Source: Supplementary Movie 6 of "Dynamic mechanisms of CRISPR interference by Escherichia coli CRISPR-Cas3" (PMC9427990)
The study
The authors rebuild the type I CRISPR-Cas3 system from purified E. coli parts (the RNA-guided Cascade complex and the helicase-nuclease Cas3) and study how it acts on DNA, using biochemistry and high-speed atomic force microscopy (AFM).

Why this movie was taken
It follows single complexes on DNA with ATP present. There are no cells. Cascade was pre-assembled with linear double-stranded DNA (about 645 bp; target site 219 and 423 bp from the two ends) on a lipid bilayer over mica at about 37 °C; Cas3 (about 100 nM) and ATP (about 2 mM) were added during imaging. Whether the addition falls within the clip is not stated. Brightness reports height; there is no fluorescence. Two panels seem to show the same scan, the right probably filtered. Magenta and cyan triangles probably mark the two DNA ends; red marks are the authors' annotations. Frame time 0.2 s; clock in seconds. Scan area is 150 or 200 nm wide (unsure).

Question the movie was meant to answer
What happens over time to the target DNA and the bound protein when Cas3 and ATP are supplied?

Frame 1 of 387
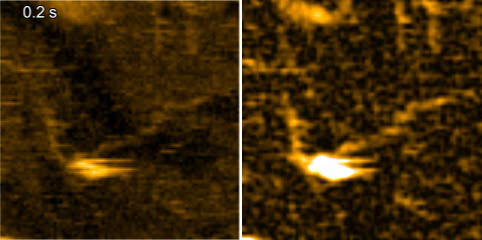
The DNA appears intact and held by a target-bound complex, the starting state for CRISPR interference. Cascade is a multi-subunit protein assembly carrying a guide RNA. From other work, it recognises a short PAM motif, unwinds the adjacent DNA and pairs its RNA with one strand, displacing the other as an R-loop. A full R-loop recruits Cas3, which nicks the displaced strand, then uses ATP to travel along single-stranded DNA, unwinding and cutting it (PMC7074321). In cells this destroys invading DNA; here the question is whether the protein reels in, shortens or breaks its DNA once Cas3 and ATP are supplied.

Two thin duplex arms leave one tall body, which is most simply Cascade at its target. If the scan is 150 nm wide, the longer-looking arm runs about 85 nm from the protein's centre, while the other shows only about 45 nm outside it. A site 219 and 423 bp from the ends predicts 74 and 144 nm, so the longer-looking arm may be the 219-bp side, with much of the 423-bp side too loosely held to be imaged. I call them longer and shorter by visible length only. They meet at a sharp angle, which Cascade bending its DNA could cause, although adsorption to the bilayer could contribute. The streaks beside the protein suggest a tall, loosely held part moving under the tip, or the tip losing contact with it. Height alone cannot show whether Cas3 has already joined, and one frame shows no unwinding or cutting.

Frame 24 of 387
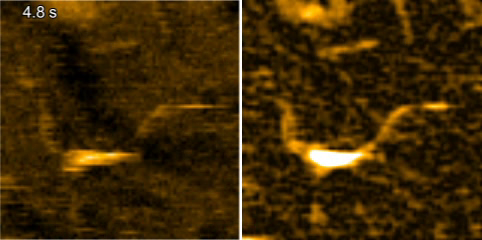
The complex stays bound at its target and the DNA remains in one piece, so nothing over these 4.6 s looks like reeling or cutting. Both arms still run into the protein in each view and neither shortens progressively. The longer arm swings and bends along its outer half, and the shorter arm flexes near its tip. This back-and-forth is what thermal motion of weakly adsorbed duplex would give, perhaps with some nudging by the AFM tip, while the protein acts as the steadier anchor.

From other single-molecule work, active Cas3 translocates at tens to hundreds of base pairs per second, so sustained reeling should already have consumed a visible part of an arm. Cas3 is therefore probably absent, or bound but not yet translocating. The protein body alternates between compact, split and elongated outlines without a trend, which fits a mobile tall part being scanned line by line rather than Cas3 arriving. A nick in one strand would be invisible here.

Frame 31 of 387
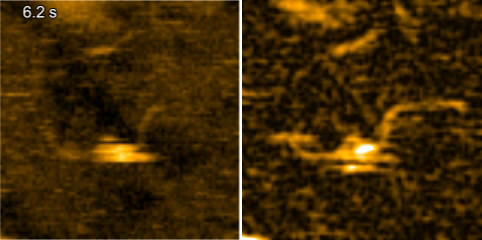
The protein–DNA complex rearranges itself without breaking or visibly losing DNA. The protein starts stretched along the base of the shorter arm, then draws into a compact body nearer the longer arm, its bulk moving roughly 10–20 nm. This uncovers thin duplex between the body and the short arm's bend. At 5.4 s that duplex seems to run along the protein's edge towards the longer arm, so Cascade is probably rolling or pivoting on its DNA, which its elongated shape would make visible.

Sliding or reeling would shorten the longer arm as the shorter one is exposed, but the longer arm keeps about its length and only becomes steeper near the protein. The short arm's outer part folds over sideways, probably by thermal motion and the change in anchor angle. A faint gap beside the protein at 5.8 s closes again, so it was not a cut. The final split body resembles earlier flicker, and a small rearrangement on Cas3 binding cannot be excluded.

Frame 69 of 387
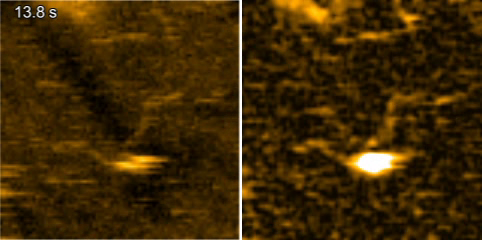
The protein shrinks in outline and then recovers its original bulk, so nothing here shows Cas3 adding mass. It is thin and stretched at 7.2–7.4 s and small again at 8.6 s. From 8.8 to 13.8 s it is usually a large, tall body, but no larger and no taller than over the first 5 s. From other work, Cas3 docks on Cascade once the R-loop is complete, which should add bulk. A return to the starting size is better explained by Cascade rolling or flattening and then standing up again, with Cas3 either absent or already present. The filtered view blends about three consecutive scans, so it also makes the body look steadier than each single scan shows.

The DNA shows no convincing processing. The short arm swings from lying along the protein's base to approaching it obliquely as the body shifts slightly; its visible length varies without a steady trend, partly because the body covers its base. The longer arm keeps its bend and overall reach, and its patchy outer part at 13.8 s probably reflects weak adsorption rather than a cut. If Cas3 is present, it is not yet visibly reeling or severing duplex.

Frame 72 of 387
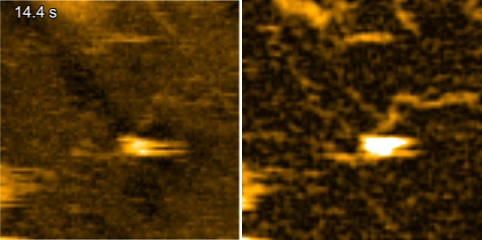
The protein shifts roughly 10–15 nm toward the bend in the longer arm, most simply as another pivot of the anchored complex, although a first short pull by Cas3 is possible. The bend and neighbouring surface material hold roughly still, so the complex itself moves rather than the whole scan drifting. It splits into stacked parts at 14.0 s, then regathers nearer the bend at 14.2 and 14.4 s. The duplex between them shortens, and the short arm's base follows the body.

If this segment were reeled in, the loss would be roughly 30–45 bp in 0.6 s, within reported Cas3 speeds. However, the outer longer arm is not drawn inward. It becomes more continuous toward the scan edge, which supports weak adsorption, not a cut, as the cause of its earlier patchiness. Covering of the DNA by the protein, or slack shifting outward, could explain the shortening. Separate tall material appears at the scan edge from 14.2 s; it could be free protein or an aggregate, and it does not touch the DNA.

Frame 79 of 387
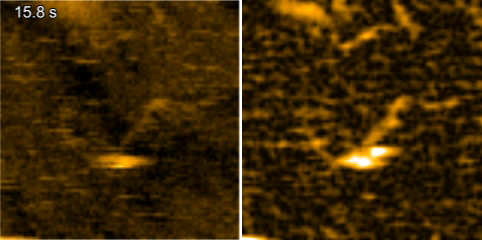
The complex swings back away from the longer arm's bend, so the shortening seen by 14.4 s was reversible and was probably not a first pull by Cas3. The protein holds its place through 15.4 s while the thin duplex leading to the bend stays continuous. Between 15.4 and 15.8 s the body shifts roughly 10 nm toward the short arm, and that duplex reappears as a longer, straighter segment. The bend itself barely moves, so DNA that had been covered or slack was probably exposed as the anchored protein pivoted; reeling followed by slippage is possible but less simple.

The body now lies over the base of the short arm, whose remainder is a faint, kinked strand, so its visible length does not measure DNA loss. The body also looks smaller and split into two parts, as in its earlier reversible changes. The tall material at the scan edge has gone after 15.0 s without reaching the DNA. A gap beyond the bend appears only at 15.8 s; weak adsorption could cause it, and one view cannot establish a cut.

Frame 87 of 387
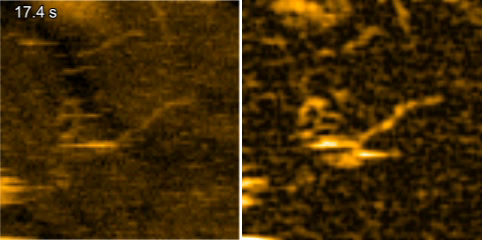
The complex loosens and reorganises on its DNA, with no sign of reeling or cutting. Between 16.0 and 16.8 s the protein forms a broad, tall body between the two arms. By 17.2 s it has spread into a lower, elongated shape, and at 17.4 s into two offset parts, one shifted toward the short arm. Cascade probably rolled or flexed under the tip. Brief Cas3 docking, or separation of two bound proteins, is possible, but similar splits have reversed before.

The longer arm stays attached. The gap beyond its bend is bridged by 16.0 s, so it was not a cut. Its sharp bend relaxes by 17.2 s as its base moves with the protein, without clear shortening. The short arm, a distinct strand until 16.8 s, becomes a patchy, loop-like tangle beside the protein. It has probably become more mobile; a loop made by Cas3 would look similar, but needs to persist and grow while the arm shortens.

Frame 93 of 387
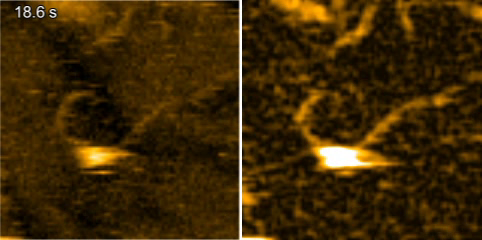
The complex settles back into a compact form and its short arm relaxes, so the looser state at 17.4 s was reversible. The two offset protein parts merge by 17.8 s, separate again at 18.0 and 18.2 s, then form a tall body at 18.4 and 18.6 s. This body is also tall in the unfiltered view at 18.6 s. Cas3 docking on Cascade could add such height, but so could Cascade standing up or being held more firmly, and two consecutive views are too few to tell.

The tangle beside the protein opens from 17.8 s into a smooth hook of duplex with one end at the complex. This weakens the idea of a Cas3-made loop and favours a mobile short arm that has re-adsorbed. A faint strand inside the hook at 18.2 and 18.4 s is gone by 18.6 s, so it is probably loosely held DNA or noise. The longer arm stays attached, keeps its reach and curves more gently, with no sign of reeling or cutting.

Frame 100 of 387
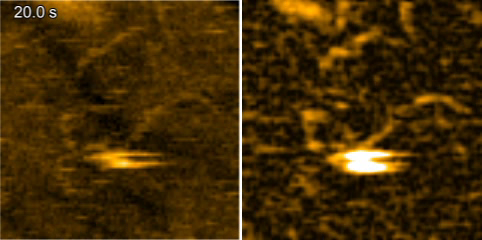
The complex swings toward its longer arm without visibly taking in DNA, another pivot of anchored Cascade. Between 18.6 and 19.0 s the protein moves roughly 15 nm until it lies beneath the base of that arm, then stays nearby. The arm's base hardly moves and its gentle arc persists, while more duplex is uncovered on the short-arm side. The tall, compact form does not last: the body is smaller at 19.4 s and splits into two stacked parts by 20.0 s, so stable Cas3 docking gains no support.

At 19.0 s the short arm appears to fold back onto the protein, briefly closing its hook into a loop. By 19.4 s the loop has opened, and at 20.0 s the arm is kinked and patchy. A faint stub beside the protein recurs from 19.4 to 19.8 s, making loosely held DNA likelier than noise for the earlier inner strand. A short-lived Cas3 loop is possible, but thermal folding and weak adsorption explain this more simply; cutting is not established.

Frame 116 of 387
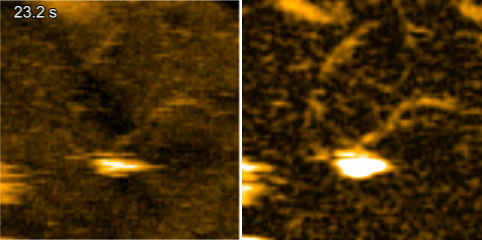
The complex stays anchored at its target and still shows no progressive reeling or cutting. The arched arm, so far called the longer one, keeps its arc and a visible path of about 80 nm. The gap at its base at 22.6 s has closed by 23.2 s, so it was not a lasting break. The protein splits at 21.0 s, then looks low and small at 22.6 s before regaining height, so it probably reorients rather than losing Cas3.

The other, mobile arm uncurls by 21.0 s and at 21.2–21.4 s runs almost without a gap into the strand that had looked separate, giving a path of roughly 115 nm from the protein. By 22.4 s it curls into a hook, leaving a gap, and at 23.2 s it is faint, which fits duplex repeatedly lifting off and re-adsorbing. If the two are one duplex, the mobile arm is the 423-bp side and the arched arm the 219-bp side. A brief end-to-end contact between two molecules could look the same, so the assignment stays uncertain.

Tall material at the scan edge beside the complex, seen before at 14–15 s, is strong again by 23.0 s. It could be Cas3, another Cascade or an aggregate, and it has not reached the DNA.

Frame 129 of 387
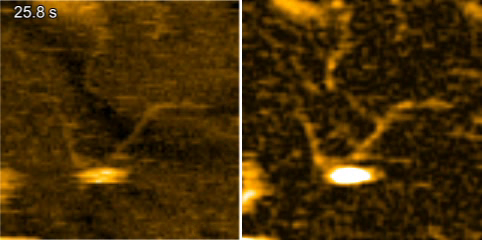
The complex remains anchored at its target, with both arms attached and no sustained shortening. The mobile arm, nearly invisible at 23.2 s, re-adsorbs as a curved strand by 23.6 s and extends into a hook at 24.0 s. Only a stub shows at 24.6 s, but the arm returns by 25.0 s and remains to 25.8 s, so the stub was probably duplex lifting off, not degradation. The other arm keeps its reach.

By 25.8 s the protein has moved roughly 10 nm to the outside of the bend, exposing both arm bases along its edge. Cascade probably pivoted about its bound site; its height dips at 24.6 and 25.4 s are reversed, so they do not show Cas3 leaving.

The strand beyond the mobile arm nearly meets it at 24.0 s, but at 25.8 s a faint extension points toward the other arm, so a single duplex is less convincing. The edge material is strongest near 23.8 s, fades at 24.2–25.2 s and returns from 25.4 s, so it comes and goes rather than building up on the complex.

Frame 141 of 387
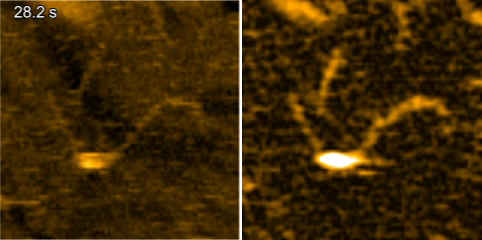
The complex stays anchored with both arms attached, and there is still no clear sign that Cas3 is reeling in or cutting DNA. The protein shifts roughly 10 nm inward between the arms, mostly in small steps, and the mobile arm shifts the same way. Cascade is therefore probably moving together with its bound DNA on the bilayer. The other arm keeps its far end nearly in place and rounds into an arch as its base moves closer. Its visible path may shorten slightly, but it reached farther at 27.0 s, so this is no steady loss.

The mobile arm is straight to 26.6 s, breaks up at 27.0 and 27.4 s, then returns continuous and bent at 27.8 s, so it was not degraded. The protein shows two tiers at 27.4 s and is compact again by 28.2 s, consistent with reorientation rather than lasting Cas3 docking.

The material at the scan edge near the complex fades by 28.2 s without reaching it. The separate strand persists, its near end now closer to the complex, but a connection remains unproven.

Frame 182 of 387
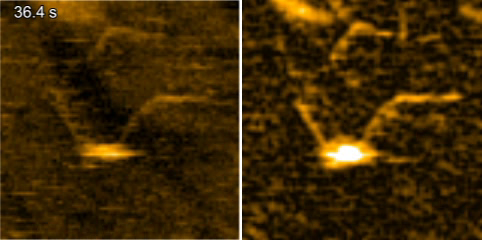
The complex stays on its target and both arms persist, so these 8 s show no progressive reeling or cutting. The arched arm straightens into a bend with a long outer segment while its visible path holds at about 80–85 nm, so its change is one of shape, not of DNA being drawn in. The mobile arm fades around 32–34 s but is distinct again by 36.4 s, consistent with re-adsorption rather than degradation.

From 32.2 s the protein occupies a broader area, with two tiers at 33.6 and 35.0 s. Cas3 docking could add such bulk, but the unfiltered body is not consistently taller, and the bulk is no greater than in the opening seconds, so Cascade spreading or reorienting under the tip explains it better.

At 28.6–29.2 s the tip of the mobile arm meets the near end of the separate strand in a sharp V. The strand then curls into a hook and its near end recedes by roughly 35 nm while the complex barely moves. They may be two molecules touching, or one duplex whose middle later lifts off, so length alone must guide the labels: the arched arm still fits the 219-bp side better. A faint strand between the arms at 31.0 s does not last, so it cannot establish a connection or a Cas3 loop.

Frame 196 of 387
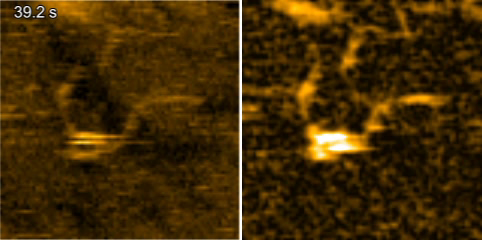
The complex goes through a large but reversible loosening while holding its DNA, still without visible reeling or cutting. The protein is broad and tall at 36.8 s, flattens by 37.4 s, separates into low parts at 37.8 s, and at 38.0–38.2 s is barely taller than duplex. Both arms still converge there, so it has probably not left its target. Two tiers regain height at 38.8 s and form a broad, layered body by 39.2 s. Cascade flexing, or lifting and re-settling under the tip, fits this best; brief loss and rebinding of a second protein such as Cas3 is possible, but height cannot identify it.

The arched arm keeps its course and at 38.2 s even shows an extra downturned tip, so its shorter outline in other views reflects weak adsorption, not degradation. Its gap at 39.2 s is not clear in the unfiltered view. The mobile arm kinks, fades and returns, finally reaching at least as far as before. The separate strand refolds without clearly joining the complex.

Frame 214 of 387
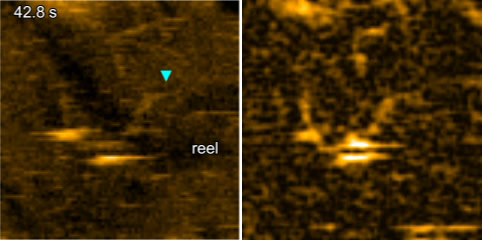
The first plausible DNA reeling begins here, with Cas3 probably drawing in the arched arm. The authors label these moments "reel" from 41.2 s, and on a 150 nm scan their marker for that arm's end moves inward by roughly 25 nm between 41.8 and 42.8 s. The arm's visible path is still about 80 nm at 42.2 s, then falls to roughly half within 0.6–0.8 s. That loss, about 40 nm, would need roughly 150–200 bp per second if all of it was reeled, within the 89–316 bp per second reported for Cas3 (PMC7074321); the marker's steadier motion suggests nearer 75. Earlier fading reversed, so lift-off remains an alternative.

The protein is broadest at 40.8–41.0 s and shrinks steadily from then on. Between 42.4 and 42.8 s it shifts about 12 nm toward the arched arm, which covers part of that DNA. At 42.8 s a single scan shows two bodies roughly 35 nm apart; Cas3 moving away from Cascade could do this, as could one complex jumping during the scan. At 39.6–41.0 s the separate strand nearly or fully meets the mobile arm, and by 41.8 s it has curled away. No cut is established.

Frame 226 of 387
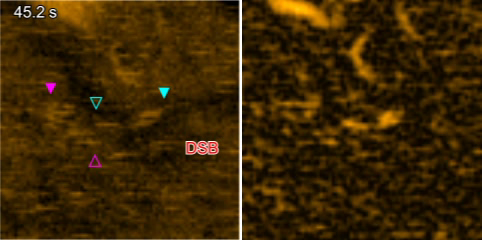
Cas3 has probably cut both strands, completing interference: the target DNA parts into two pieces, which the authors label as a double-strand break (DSB) from 44.2 s. The arched arm first stays short, at about 30–40 nm from the protein in most views from 42.8 to 44.0 s instead of about 80, and its end marker moves inward until 43.6 s, then partly back. This lasting loss favours reeling over the brief fading seen earlier, though weak adsorption could still hide some DNA.

At 44.0 s both arms still converge on the protein. At 44.2 s a gap separates the arched arm from it, and by 44.4 s that arm lies beside the body while the mobile arm still runs into it. A cut close to the complex fits Cas3 nicking one strand and then the other.

The protein loses height sharply at 43.2–43.4 s, recovers, and in the unfiltered view has gone by 45.0 s, leaving the arched fragment and faint remains of the other; the filtered view follows at 45.2 s. Open markers probably show the new ends. The unconnected strand remains clear, so imaging failure is unlikely, but so short an absence cannot prove release, since the 38.2 s flattening reversed. The second body at 42.8 s is absent from the next unfiltered scan, so one complex jumping during a single scan is likelier than Cas3 leaving Cascade.

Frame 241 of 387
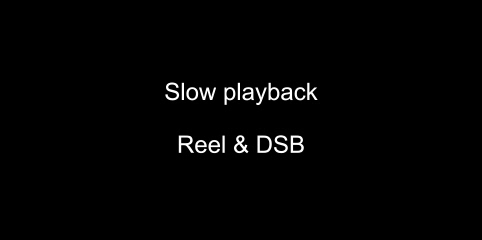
The cut now looks permanent: the target DNA remains as two separate duplex fragments, and the complex has probably left both. From 45.8 to 47.8 s the pieces move independently, the kinked one straightening into a gentle curve until they lie nearly side by side. Their ends come close but never rejoin for long, unlike the earlier gaps, which closed. No tall body returns in either view, an absence far longer than the flattening at 38.2 s, so release is now more likely than reorientation. Cascade and Cas3 may have left together once the DNA was severed, though tip force could have helped dislodge them.

Neither fragment shortens steadily, so no further digestion is evident, as expected if the nuclease has gone. Both look shorter than intact arms should, but weak adsorption prevents estimating how much DNA was lost. Recording gives way here to a title card announcing slow playback of "Reel & DSB", so what follows should be a replay rather than new activity.

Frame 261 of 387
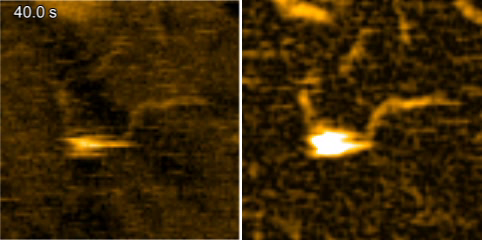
The clock has returned to 40.0 s, so this is the replay: the target DNA is whole again only because we are seeing the complex before reeling and cleavage. Cascade still joins both arms, the mobile one leaving one end of the protein and the arched one meeting its tapered opposite end. This fits an elongated complex lying along its bound site, possibly with Cas3 already docked, although the fast scan may smear a mobile part sideways. The taper is present before the authors' "reel" label at 41.2 s, so it is not by itself a sign of Cas3 advancing.

The arched arm's visible path is about 80 nm if the scan is 150 nm wide, close to the 74 nm expected for 219 bp and well short of the 144 nm for 423 bp. The mobile arm shows only a shorter stretch, with patchy material between it and the separate strand; its missing length could be loosely held, or could be that strand. This view provides the baseline for judging DNA shortening.

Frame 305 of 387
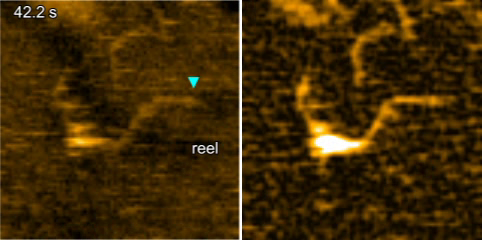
Cas3 may be starting to pull on the DNA, but the slow replay shows no measurable intake by 42.2 s. The authors' "reel" label appears at 41.2 s. Even so, the arched arm's visible path stays at roughly 80–88 nm without steady inward motion. Its end marker steps outward between 41.4 and 41.6 s and is only about 8 nm inside its first position by 42.2 s. Any real shortening must therefore come mostly after 42.2 s, or be too small to see here.

The arm does change shape: its rounded shoulder becomes an oblique stretch with a sharper bend, thickened beside the bend at 41.8 and 42.2 s. Tension from Cas3 or a small kink could cause this, as could re-adsorption. The protein is broadest and tallest at 40.8–41.0 s, then shrinks through 42.2 s, so stable Cas3 docking is not shown; Cascade reorienting remains possible. The mobile arm stays attached, and the separate strand, which nearly touched it up to about 41 s, draws away into a hook.

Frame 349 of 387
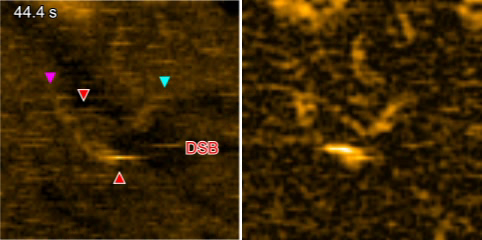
Cas3 probably reels in the arched arm and then helps sever it, and the slow replay makes the intake more convincing. The arm's outer segment shrinks at 42.4 s, fades at 42.8 s and leaves only a short stub from 43.0 to 44.0 s. On a 150 nm scan the visible path falls from about 80 to 40 nm, most of it within 0.6–0.8 s. Part of that may be lift-off, and about 12 nm is the protein moving toward this arm while more of the mobile arm becomes exposed. The two bodies at 42.8 s are probably one complex caught twice as it jumped, since the next unfiltered scan shows a single body. The protein nearly loses its height at 43.2–43.4 s before recovering, a loosening like that at 38.2 s.

The DSB label appears at 44.2 s. At 44.4 s a gap separates the arched arm from the protein, while the mobile arm still leads toward it. The red triangles probably mark the new ends. The freed hook looks longer than the stub, suggesting that some hidden or reeled DNA was released upon cutting rather than digested.

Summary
Cascade uses its guide RNA to open target DNA into an R-loop and, from other work, recruits Cas3, which nicks the displaced strand and then uses ATP to unwind and cut it (PMC7074321). Cas3 cannot be told apart by height here, so its arrival is inferred. From 0.2 to 42.2 s one protein body held two duplex arms. It pivoted, split and flattened reversibly (notably at 37.4–38.8 s) and never grew beyond its starting bulk, while the arms faded and returned without lasting loss, as expected for mobile, weakly adsorbed DNA. The arched arm's visible path stayed near 80 nm on a 150 nm scan, so it is probably the 219-bp side; the mobile arm is incompletely seen and at times met a separate-looking strand. The authors label reeling from 41.2 s. The arched arm's path then fell to about 40 nm between 42.2 and 43.0 s and stayed short until 44.0 s. At 44.2 s that arm separated from the complex, labelled DSB. The tall body was gone by 45.0 s in the unfiltered view, and two fragments moved independently through 47.8 s. The later frames replay 40 s onward slowly and are not a second event.

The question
The movie answers this partly. It clearly shows one target DNA separating into two lasting pieces (44.2–47.8 s, frames 221–239; replayed up to frame 349), so a double-strand break is well supported, and the protein then disappears. Reeling beforehand is plausible but less secure: the arched arm loses about half its visible path at 42.2–43.0 s (frames 211–215; replayed between frames 305 and 349) and, unlike earlier fading, does not recover it before the break. Lift-off could still contribute, and the protein's own shift of about 12 nm covers part. Two other films of the study (Movies 5 and 7) carry the same reel and DSB labels. In Movie 4, pressing the tip harder stripped off a bound complex but left the DNA in one piece, so tip force is a better explanation for protein loss than for the cut. The movie does not show when Cas3 arrives, the first nick, ATP dependence or which arm is PAM-proximal; no-ATP and nuclease-dead Cas3 controls would help.

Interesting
First, about 42 s without lasting DNA loss preceded roughly 2 s of reeling and cutting. In Movie 7 the labelled reel also lasts only about 1.6 s before the break, whereas in Movie 5 reeling was twice followed by release, long before a break near 140 s. Reeling may therefore be reversible, with the second cut rather than translocation as the slow step. Confidence is low, because the addition time is unknown and molecules are few. Dwell times across Cas3 concentrations, with fluorescent Cas3, would separate arrival, reeling and cutting.

Second, the freed hook at 44.4 s looked longer than the stub before it. Cas3 may hold reeled DNA in a loop while staying with Cascade, and cutting may release it. From other work, about half of the moving T. fusca Cas3 molecules stay with Cascade, but E. coli Cas3 was seen to run away from a Cascade that stayed bound (PMC7074321), so looping by the E. coli complex would be notable. Confidence is low to moderate, since re-adsorption could look the same. Optical tweezers, or measured contour lengths with nuclease-dead Cas3, would test this.

Third, the tall body vanished within about 0.8 s of the break and no further digestion followed. Cleavage may destabilise the complex and free it for another target. Against a strict rule, in Movie 7 tall material is still seen on one fragment up to 3 s after the break. Confidence is moderate for the disappearance here and low for the cause. Two-colour single-molecule imaging of Cascade and Cas3, with varied AFM tip force, would show which protein leaves and why.

